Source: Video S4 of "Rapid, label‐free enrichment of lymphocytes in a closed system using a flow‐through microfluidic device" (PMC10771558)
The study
The authors build a transparent PDMS device that sorts blood cells by size without labels (controlled incremental filtration, CIF). In each CIF element, a central (retentate) channel is flanked by two side (filtrate) channels, separated from it by rows of filtration gaps; a small part of the central flow is drawn through each gap. The device has 'separator' and 'concentrator' elements, with channels about 140 µm deep. A peristaltic pump with a 3-roller head drives the flow.

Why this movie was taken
It belongs to a series filming the same channels with no pulse dampener or with dampeners of different volumes at the device input; here the dampener is 10 mL. A dilute red blood cell suspension (donor not stated) is pumped at 5 mL/min. Images are greyscale, with no marker named. Separator and concentrator elements are shown at different magnifications; which is which in a given view is unsure. A green arrow is an author annotation. No time stamp, frame interval or scale bar is known.

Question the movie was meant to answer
How do cells and flow in the central channel, gaps and side channels behave over the pump's cycles with this dampener?

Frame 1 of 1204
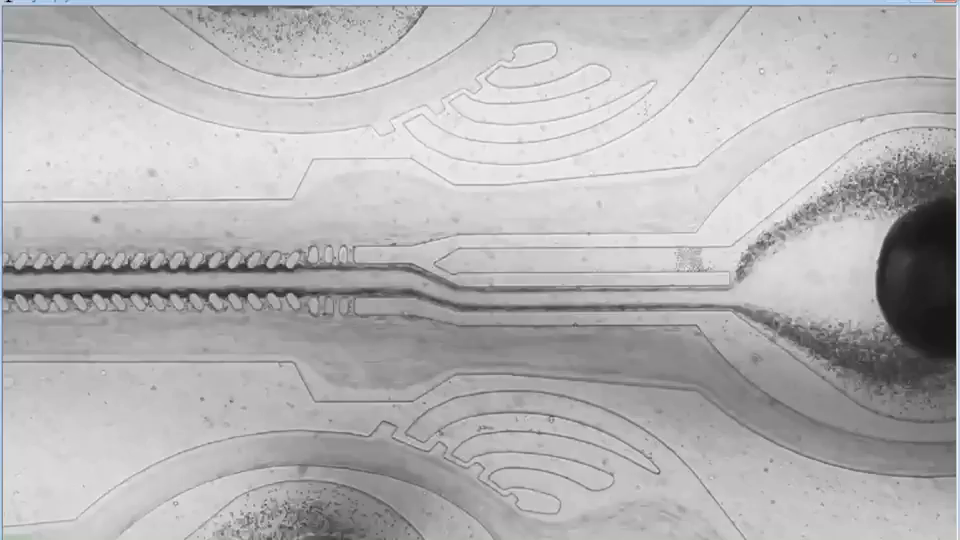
Red blood cells are being concentrated by size-based filtration in the transparent device. Oblong posts line the central retentate channel, and a little fluid leaves through each gap between them into the flanking filtrate channels. In controlled incremental filtration generally, a gap can be wider than a cell: a cell stays behind if the fluid layer skimmed off is too thin to carry its centre through. Retention therefore depends on a steady split of flow, which each pump roller can disturb. The movie tests whether the 10 mL dampener, which should absorb and release volume, smooths those pulses.

In this frame the red cells form two dense bands along the inner faces of the post rows, darkened by absorption and scattering. Successive withdrawals have probably drawn cells toward the gaps without carrying most of them through, leaving a paler core that may be near the feed concentration. The filtrate channels carry only faint streaks, though dark grains between some posts suggest cells at or in the gaps. The bands remain separate into the port chamber and spread there as two granular streams, as expected for laminar flow with little mixing. That layout suggests flow toward the port, probably an outlet, but one frame cannot establish direction or pulsation.

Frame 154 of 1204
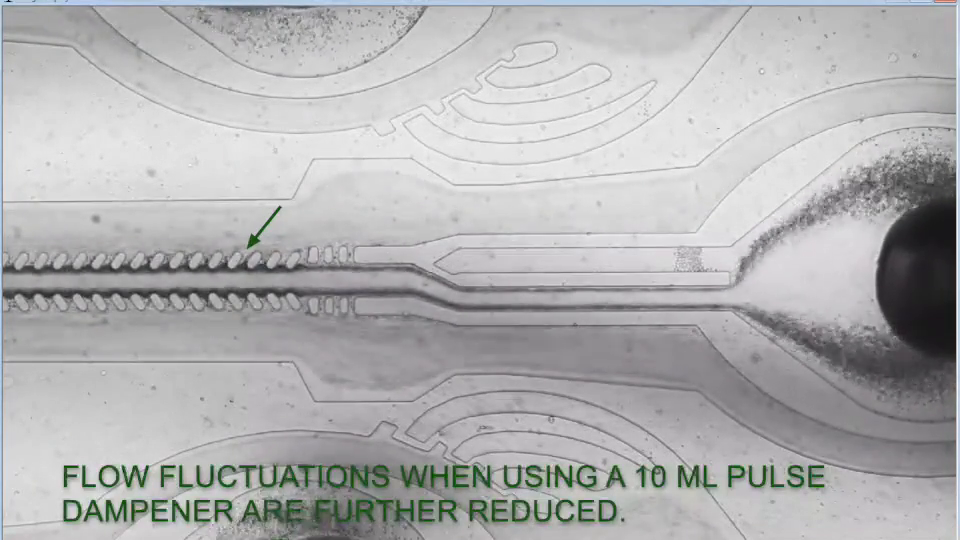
The concentrator keeps its red cells in a stable layered flow, but a small pulse still reaches the gaps. Both dense bands hold their position and nearly the same width along the post rows, and they reach the port chamber as two separate streams around a pale core. The on-screen label now identifies this element as a concentrator, whose job is to shed fluid and leave cells in a smaller volume.

The arrow points to gaps in one post row. Dark cells bulge outward into the last gaps of both rows together and fall back, about every 31 frames (near 31, 61, 91, 121 and 154). Both rows moving in step suggests that the skimmed layer thickens briefly in each pump stroke, drawing cells toward the filtrate. The undampened movie of the series has the same rhythm, with gap swings a little more than twice as large, so the 10 mL dampener probably absorbs much of each roller's pulse but not all. No dense plume follows in the filtrate channel, so most cells seem to stay behind.

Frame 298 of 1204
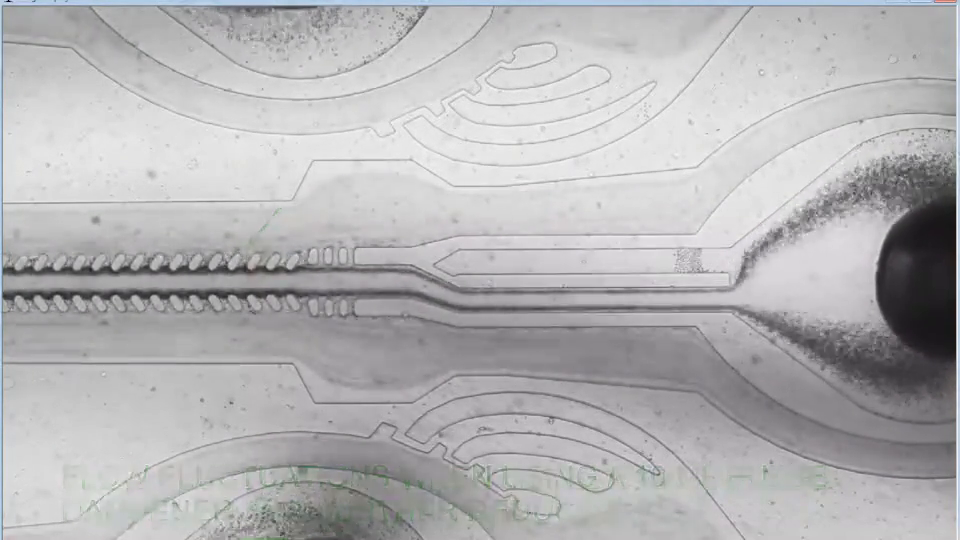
The red cells keep the same layered flow, and the gaps keep pulsing gently. Both dense bands hold their place and width along the post rows and through the exit channel. Cells near the end of both post rows still bulge into the gaps and fall back about every 31 frames (near 187, 217 and 247), so the split between central and filtrate flow probably swings slightly with each pump stroke and is otherwise steady. No dense plume enters the filtrate channels, though some cell loss through the gaps cannot be excluded.

In the port chamber the fine grain of each stream differs from view to view while its outline barely shifts, which suggests cells are continually replaced along nearly fixed flow paths.

The small patch of grains beside the exit channel stays put, so it is probably trapped material and no guide to the flow. A steady layout does not prove steady speed: a laminar stream can quicken and slow while keeping its shape.

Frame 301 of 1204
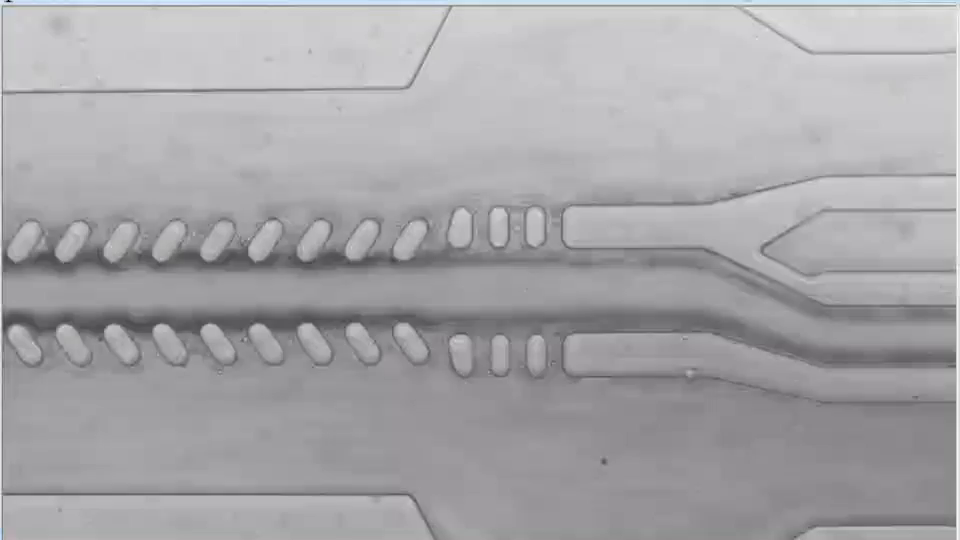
The red cells did not rearrange here: the movie cuts to a view about 2.5 times closer, and its matching posts and fork suggest the same kind of element, perhaps the same one. The cells still travel in two dense layers along the inner post faces, around a paler core. Both layers follow the bend into the exit channel without mixing, as laminar flow predicts.

Individual cells smear into smooth bands, probably because they move several cell lengths per exposure. They looked granular in the port chamber, where the wider path should slow them.

A faint dark haze now lines the outer side of one post row and continues along the wall beyond it, with weak lengthwise streaks in the filtrate channels. Some cells are probably slipping through the gaps and staying near the posts, so retention looks strong but incomplete, though wall shading could contribute. This brief stretch after the cut cannot show whether leakage follows the pump cycle.

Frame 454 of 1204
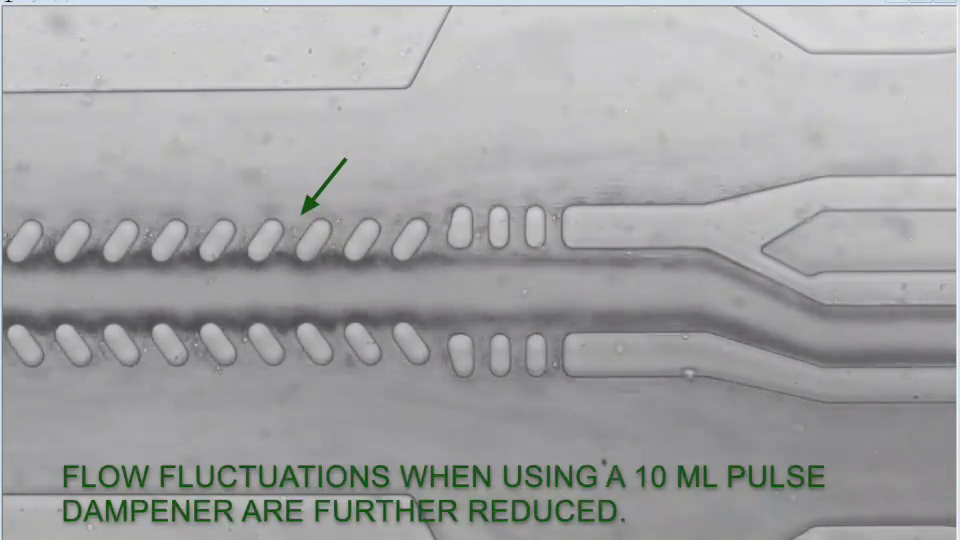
The concentrator, as a label now names this closer view, holds its red cells in two layers whose outer faces pulse gently at the gaps. Each layer keeps about the same position and width and follows the bend into the exit channel.

The layers are scalloped, bulging slightly into each gap and staying dense past the next post. Fluid probably bends toward the gap while most cells stay on paths that continue downstream, as this filtration is designed to work. About every 31 frames (near 343, 373, 406 and 436) the bulges deepen into the gaps of both rows at once, most strongly near the arrow, then withdraw. Each pump stroke probably thickens the skimmed layer for a moment.

Fine grains in the gaps and short, changing streaks outside the arrowed row suggest that a few cells slip into the filtrate. The filtrate shows no clear darkening in step with the bulges, so most cells pulled into the gaps seem to be swept on rather than lost. Some round bodies beside particular posts stay fixed, so they are probably stuck cells or debris, and grains there overstate leakage.

The dampener therefore leaves a small, regular swing in the split of flow.

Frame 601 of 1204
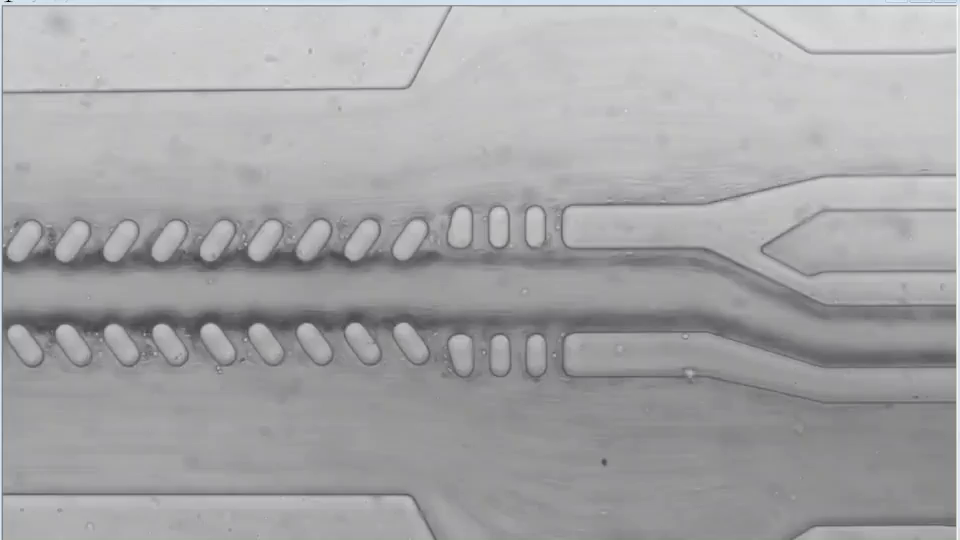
The red cells keep the same layered flow, with no lasting change, and the gaps keep pulsing. Both dense layers stay along their post rows, around the paler core, and follow the bend into the exit channel as before. The bulges at the gaps darken and fade together in both rows about every 31 frames (near 466, 499, 529 and 559). Random crowding of passing cells would not keep that rhythm or link the two rows, so the filtrate split probably swings slightly with each pump stroke. The bulges do not grow into a plume.

At the end, the layers look slightly thinner and more streaked. Fewer cells near the gaps or faster flow could do this, but it appears in a single view just as the caption disappears, so video compression may explain it.

Bright grains between and behind the posts recur at the same places, which supports trapped cells or debris. Retention looks good through these pulses, though leakage is too faint here to measure.

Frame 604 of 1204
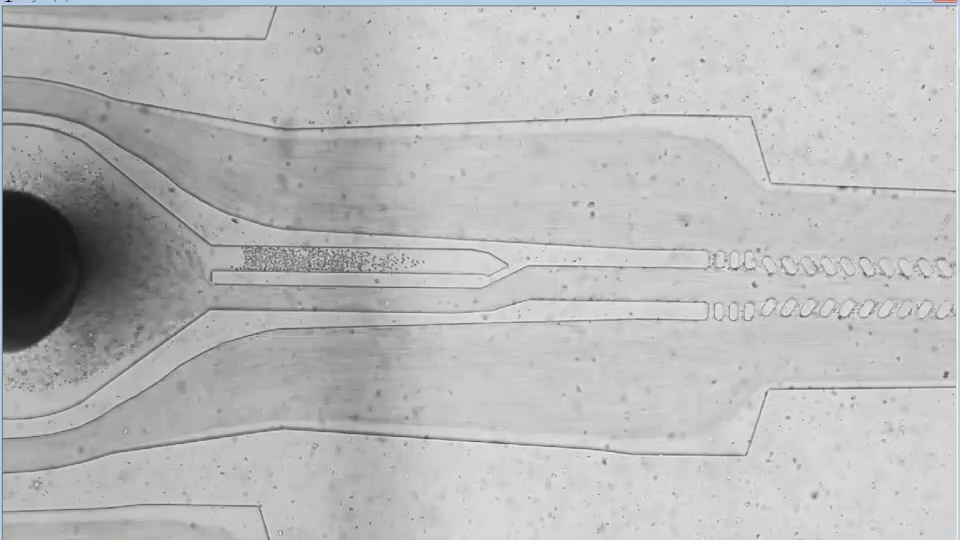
The red cells now enter a different setting, because the movie cuts to a wider view of another element rather than the same cells rearranging. No dense layers line these posts. The central channel is evenly pale grey, and the filtrate channels hold similar grey, streaked fluid with a clearer margin along their outer walls. Red cells are probably passing through these gaps with the fluid and following layered streams in the filtrate, as expected if this is a separator meant to let small cells out. That contrasts with the labelled concentrator seen before, which kept most red cells in its central channel.

Cells sit packed and individually resolved in a narrow side pocket that opens to the port chamber and appears closed at its far end. They have probably settled there out of the main flow, while cells in the channels smear with motion. The haze beside the port is probably partly shadow. This brief stretch cannot test for pulses.

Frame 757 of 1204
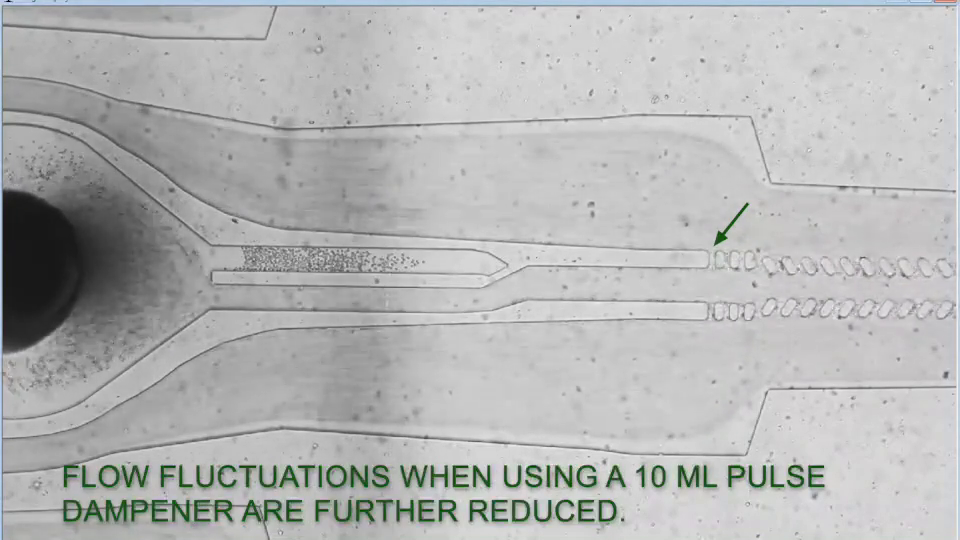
The separator, now named by a label, passes red cells into its filtrate channels along steady paths, but its retentate flow nearly stops for an instant. Near frame 688, cells throughout the central exit channel, from the last gaps to the port, appear singly as sharp grains instead of streaks, and are streaked again in the views just before and after. The filtrate stays streaked in that view, so this is a local slowing, not a change of focus. A dip in pump pressure probably halts the retentate outflow briefly while fluid still leaves through the gaps.

The edge between cell-bearing fluid and the clearer margin along the outer filtrate walls curves around the widening just past the last posts and holds its place. In the undampened movie of the series this edge swings with every pulse, so its stability here fits effective damping of the larger split of flow.

The cells packed in the side pocket keep almost the same arrangement, so no strong sloshing reaches them, though settled cells would respond weakly. The stall lasts less than six frames, so others could be missed.

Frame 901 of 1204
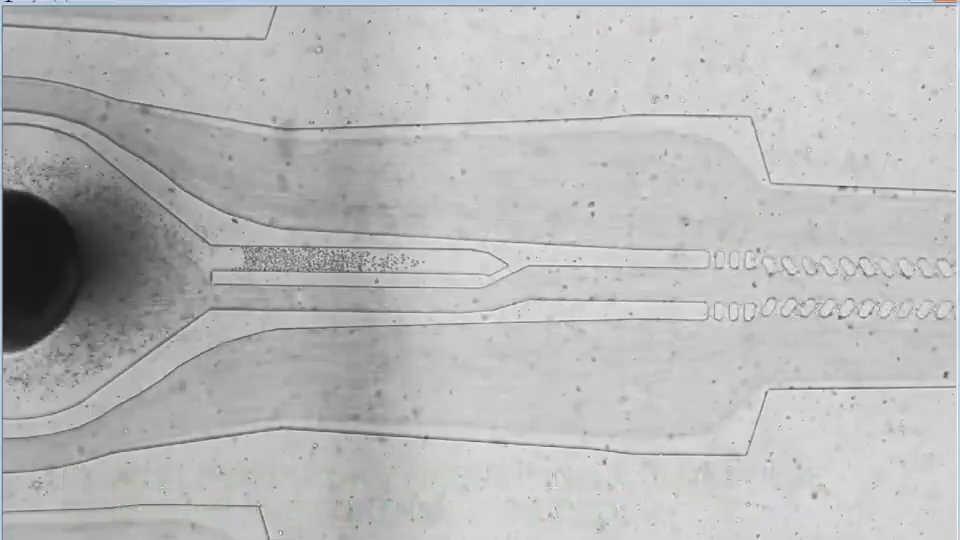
The red cells keep following the same steady paths, with no lasting change and no further stall caught in the central exit channel. The edge between cell-bearing fluid and the clearer outer margin of each filtrate channel still curves past the last posts in the same place, so the overall share of flow crossing the gaps stays nearly constant. Fine grains in the last gaps do vary with a weak rhythm of about 31 frames, so a small pulse probably still reaches them each pump stroke. Faint streaks in the filtrate vary from view to view, which fits cells still being carried along.

The cells in the side pocket still thin out toward its closed end at the same point, so little fluid seems to be pushed in and out there, although a rigid dead end would respond weakly anyway. In the port chamber the grain looks finer in the last view, but the caption vanishes then, so compression may explain it. Equal changes in speed everywhere, or brief stalls between views, remain possible.

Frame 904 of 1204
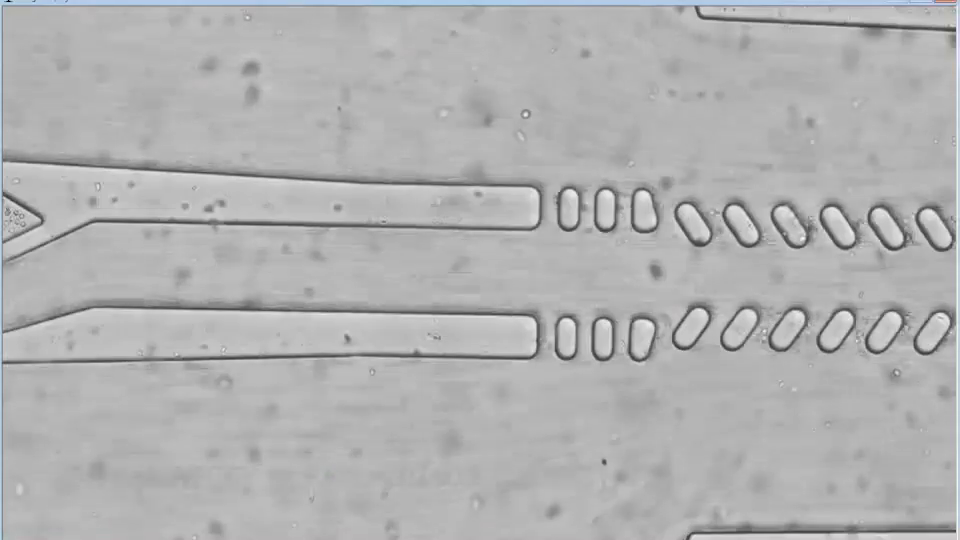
The movie cuts to a view about 2.4 times closer, so the red cells did not rearrange. The matching fork, pocket and posts suggest the same kind of element as the separator labelled in the wider view, perhaps the same one. The cells still make the central and filtrate channels similarly grey, with no dense layers on the inner post faces. They are probably crossing the gaps with the fluid, as a separator should let small cells do.

Flowing cells blur into fine lengthwise streaks, while round cells stand out singly in the pocket's walled tip. That confirms a dead end, where cells have probably settled out of the flow. The tip looked nearly empty in the wider view, so this clip may come from another time, or the sparse cells went unresolved.

Dark, thin streaks hug some channel walls, perhaps slower cells or wall shading. The clear filtrate margin now lies mostly out of view, so the gap flow must be judged near the posts. This brief stretch cannot test for pulses.

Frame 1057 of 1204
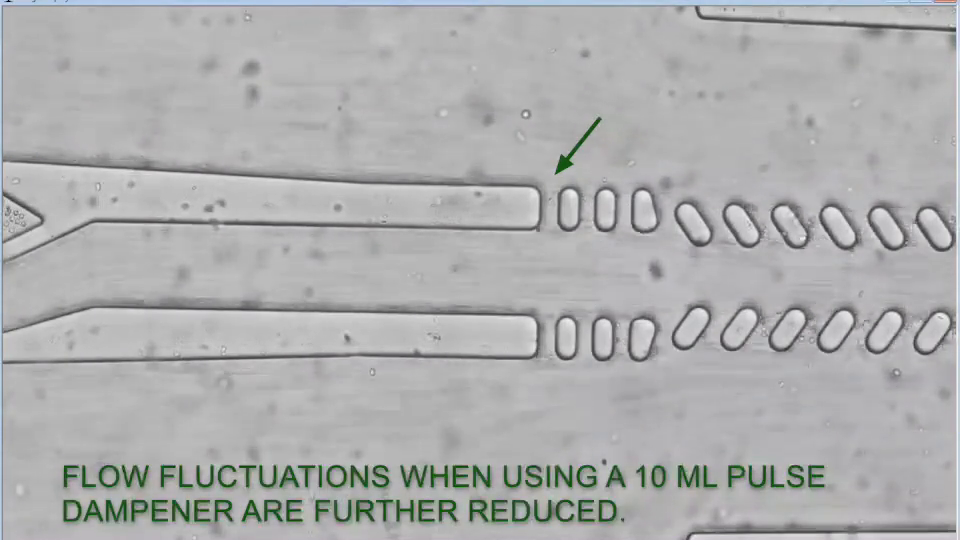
The separator, labelled again in this closer view, keeps its red cells on the same paths, but its retentate flow falters in time with the pump. Twice, near frames 910 and 1033, the cells in the central exit channel stand out singly as sharp grains for one view and are streaks again in the next, while the filtrate stays streaked. The two stalls lie 123 frames apart, four cycles of about 31 frames. Retentate outflow probably nearly stops when the pressure dips, too briefly to be caught in every cycle.

The last gaps, where the arrow points, follow the same rhythm: small round cells sharpen there near 913, 943, 976, 1006 and 1036, just after each stall that was seen, and then blur. Flow through these gaps probably slows or shifts briefly in each stroke. No lasting build-up, reversal or plume follows.

The thin dark layer along one wall of the central exit channel keeps its place while its streaks vary; it is probably a slow, cell-rich layer near the wall, with some wall shading. Many fixed grains and blurred spots are stuck material or dirt out of focus and say nothing about flow.

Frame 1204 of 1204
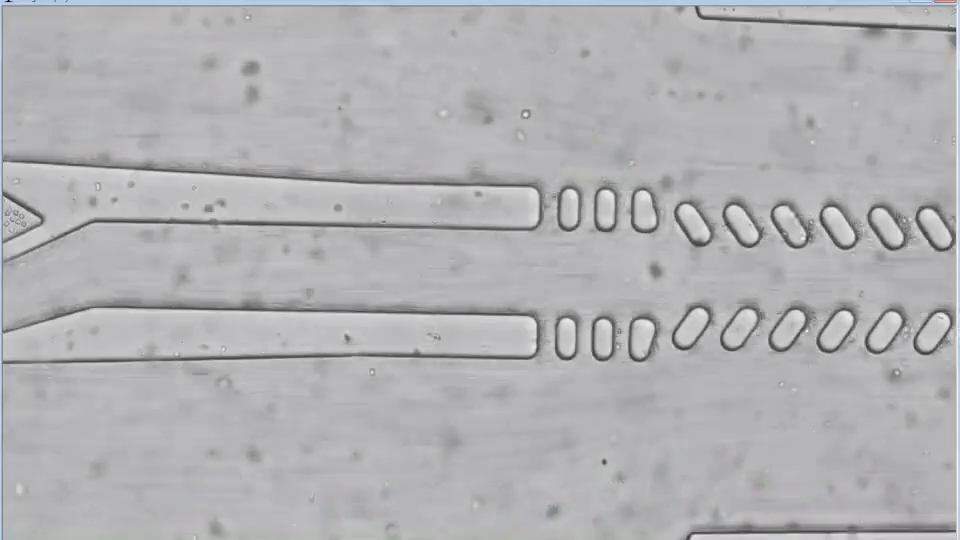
The red cells keep flowing through this separator along the same paths to the end of the movie, with the same small, regular pulse. Near frame 1126 the cells in the central exit channel again appear singly and sharp for one view, then streak as before. This is 93 frames after the last such stall, three cycles of about 31 frames, so the retentate outflow probably falters in step with the pump.

The last gaps, beside the long dividing walls, are the liveliest place. Small round cells sharpen there near 1069, 1099, 1129 and 1159 and blur in between. Cells probably cross or linger more slowly at that point of each stroke.

Central and filtrate channels stay similarly grey, and the dark, streaked layer along one wall of the exit channel persists, so these pulses leave no lasting rearrangement.

Across the movie, steady layers and filtrate paths fit good damping, yet the gaps and the retentate exit still pulse. Without measured cell speeds, the size of the remaining swing in flow is unknown.

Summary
Controlled incremental filtration sorts cells by drawing a thin fluid layer from the central channel through each gap. A cell leaves if that layer is thick enough to carry its centre across; the fraction drawn, not the gap width, sets the cutoff (PMC9376077). Sorting therefore needs a steady split of flow. Labels name two elements. In the concentrator (frames 1–300, closer from 301), red cells stay mainly in two dense layers along the inner post faces, around a paler core. The layers remain separate into the port chamber, with slight leakage into the filtrate. In the separator (from frame 604, closer from 904), red cells make the central and filtrate channels similarly grey, so many probably leave through the gaps. Layers and filtrate edges hold their places throughout, but a small pulse recurs about every 31 frames at the gaps. The separator's retentate outflow also stalls for an instant (near 688, 910, 1033 and 1126). Real times are unknown.

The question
Largely answered: the 10 mL dampener reduces pulsation but does not abolish it. In the concentrator, cells bulge into the last gaps of both rows together about every 31 frames (1–250 and 330–580), without an obvious plume in the filtrate. In the separator, cells sharpen in the last gaps at the same rhythm, and cells in the central exit channel freeze in single views. In the closer view these stalls fall whole cycles apart. The undampened movie has the same period, which ties the rhythm to the pump. In the concentrator gaps, the swing in darkness falls from no dampener through 5 and 10 mL to nearly nothing with 30 mL; with 10 mL it is a little under half the undampened swing. The outer filtrate edge, which swings without a dampener, stays put here. Darkness is not flow, so the remaining swing in speed and the cells lost per stroke are unmeasured. The stalls last less than six frames, so some may be missed.

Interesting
First, the retentate exit nearly stops while the filtrate still streams (688, 910, 1033, 1126). For that instant more fluid may leave through the gaps, which could explain why cells are pulled outward each stroke. The stall is clear; the cause is a guess. High-speed tracking in both outlets, with inlet pressure recorded, would test it. The authors' captions give about 73% lymphocyte purity without a dampener and 89% with 30 mL, so such moments may matter.

Second, dense red-cell layers form around a paler core (1 and 301). In a related device, red cells built up in the retentate because their effective diameter varies near the gaps and some do not follow the filtrate (PMC9376077). The layering is clear; its cause here is moderately sure. Varying feed concentration and cell stiffness would test it.

Third, cells occupy the dead-end pocket beside the exit channel in both elements, and in the separator they keep almost the same arrangement (604–901). They probably settled there and could be lost or age. Round grains also persist beside particular posts (301, 1204), perhaps adhering cells or debris that could narrow gaps. Flushing, tilting and staining would distinguish these.

